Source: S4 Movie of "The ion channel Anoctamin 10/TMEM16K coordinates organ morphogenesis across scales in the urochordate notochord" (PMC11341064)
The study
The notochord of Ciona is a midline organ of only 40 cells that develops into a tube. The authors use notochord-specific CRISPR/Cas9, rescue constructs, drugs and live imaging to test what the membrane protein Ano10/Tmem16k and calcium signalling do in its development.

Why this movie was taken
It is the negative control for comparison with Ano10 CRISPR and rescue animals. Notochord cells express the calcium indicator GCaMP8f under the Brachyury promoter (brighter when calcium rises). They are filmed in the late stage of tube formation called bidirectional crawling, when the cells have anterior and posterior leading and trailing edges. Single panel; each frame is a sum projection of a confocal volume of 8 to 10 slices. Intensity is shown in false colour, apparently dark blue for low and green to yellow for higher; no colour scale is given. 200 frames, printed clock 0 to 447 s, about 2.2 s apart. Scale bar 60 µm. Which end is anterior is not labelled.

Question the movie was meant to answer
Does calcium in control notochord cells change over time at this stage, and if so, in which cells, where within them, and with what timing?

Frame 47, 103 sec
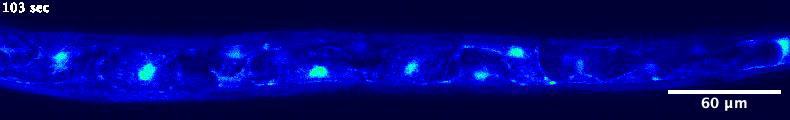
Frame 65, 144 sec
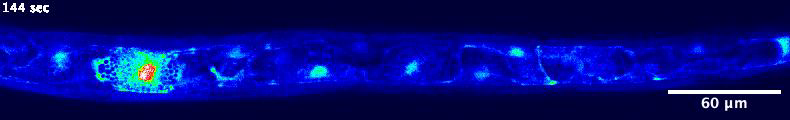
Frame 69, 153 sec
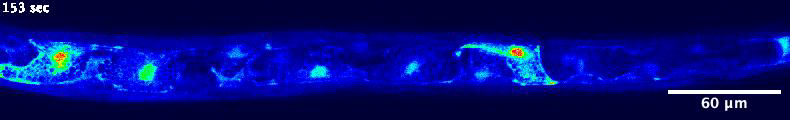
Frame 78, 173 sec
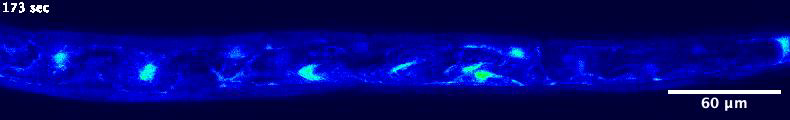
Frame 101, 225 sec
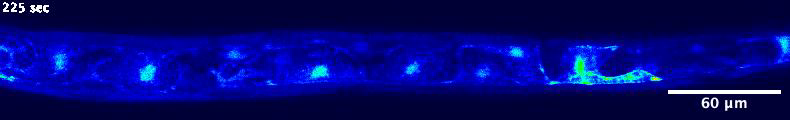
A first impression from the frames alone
One junctional foot seeds calcium flares in cells on both sides of a border. Seen: the foot brightens before the cell on the end-cell side of it (79 to 83 s and 216 to 225 s). It also brightens before the cell on the other side (144 to 153 s and 306 to 312 s). The upright border lights at 270 s with a dim cell's flare. The foot stays visible between flares. Inference: this contact may be a calcium hotspot (adhesion to the sheath, clustered channels or ER-membrane contacts) that ignites one neighbour at a time, rather than each cell having a private trigger. It could also be two overlapping crawling tips that summed projection merges.

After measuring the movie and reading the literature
Calcium flares often start near touching cell tips
In one sea squirt notochord, a bright point where neighbouring cells touch lit before the nucleus in four of five calcium flares of the two cells beside it; the authors already report flares starting at such tips, and the movie does not show one shared trigger.

The main limits come first. This is one animal, one contact and five flares. No single slices or membrane label exist, so which cell's membrane lights cannot be decided here, and cause was not tested.

Notochord cells at this stage crawl along the sheath, meeting at narrow tips. The first reader saw one bright foot light before flares in the cells on both sides and proposed a shared trigger.

The early lighting is partly real. The foot reached half-maximum before the flaring cell's nucleus in four of five flares, by about 2 to 9 s. Against the cytoplasm next to it, the lead exceeds one frame in only two of five at half-maximum and one of five at 25% of maximum. That one, the left cell's first flare, overlaps a third cell's flare. Shifted-time controls give p = 0.03 for the four of five, with regions chosen after viewing.

A single shared trigger is not supported. The right cell's third flare began at its opposite tip and reached the foot last; once, at about 328-337 s, the foot brightened alone. The lit part of the foot also sits further left in both left-cell flares than in the three right-cell flares, in every strip tested. Two abutting tips merged by the summed projection would do this. But evidence against my reading is also real: in the foot core the shift is only 0.4-0.8 um, the two-component fit gains much less than my first, wider analysis implied, and both core components correlate with both cells. Spill-over from the adjoining cytoplasm could contribute. I put two or more tips at about 0.65.

The source paper already reports the biology. It says leading and trailing edges can start waves and pass signals between neighbours. Fig 7I shows the left cell's first flare, S7M shows this foot at 76-87 s, and Fig 12F draws edges as entry and exit sites.

One caution concerns S7M. It is drawn as a wave from Cell 1 to Cell 2, yet Cell 1's nucleus and mid-body stayed near baseline from 74 to 87 s. Its base and foot edge rose weakly only afterwards, which leaves transfer in the reverse direction, or local transfer between tips, possible.

In the rescue movie some flares appear edge-first by eye, untimed; the mutant movie was not testable. The nearest other opened paper, on Xenopus mesoderm, describes transients mostly confined to single cells. What is left as new is small: timings and positions at one contact.

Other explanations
Not mutually exclusive.
1. Passage of signal across the contact (authors' reading), about 0.3 for at least one event. For: border, foot and third cell lit at 139-144 s before the left cell (1 of 2 left flares); after the right flare at 80 s the left cell's foot edge rose to 7 sigma and its base to about 5 sigma by 100 s, a weak delayed response. Against: in the event of S7M, Cell 1's nucleus and mid-body stayed within 1.5 sigma from 74 to 87 s, so no wave is seen arriving through Cell 1; no right-side cell was active before the second left flare.
2. One shared hotspot igniting either cell (first reader), about 0.15. For: foot before nucleus in 4 of 5; core overlap. Against: shifted centroids, the reversed flare, and a foot-only event.
3. Thin bright tip, slice timing or display making the foot seem early: about 0.1 for all leads, about 0.5 for Right 1 and Left 2, whose lead over adjacent cytoplasm is under one frame. Half-maximum times are normalised per region, which counts against a colour-threshold effect.
4. Drift or focus: about 0.02.

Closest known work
PMC11341064 (source; text passages and Figs 7, 12, S7 opened) is nearest: same movie, border and two of the same events, same claim of edge initiation. Left as new: only timing and position measurements for 5 flares at one contact, one foot-only event, one reversed flare.
PMC5799360 (passages opened): Xenopus leading mesoderm; transients nearly all in single cells, multi-cell waves only occasional; no shared contact followed in those passages.
PMC11974816 (passages opened): TRPV4 calcium at lamellipodia of cultured cells; no contact shared by two flaring cells in those passages.
PMC7168262 (abstract only): local calcium at gap junctions; different system.
No closer paper in searches.

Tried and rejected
Drift and frozen frames as causes. A fixed foot-first rule: fails in 1 of 5 flares. My own first two-component split: overstated by including adjoining cell body, weakened when repeated on the foot core. My first claim that Cell 1 was silent throughout S7M's event: narrowed, since its base and foot edge rise weakly afterwards. The S6 frame 91-92 burst looks like a field shift and was not counted. The other movies carry no calcium indicator and were not opened.

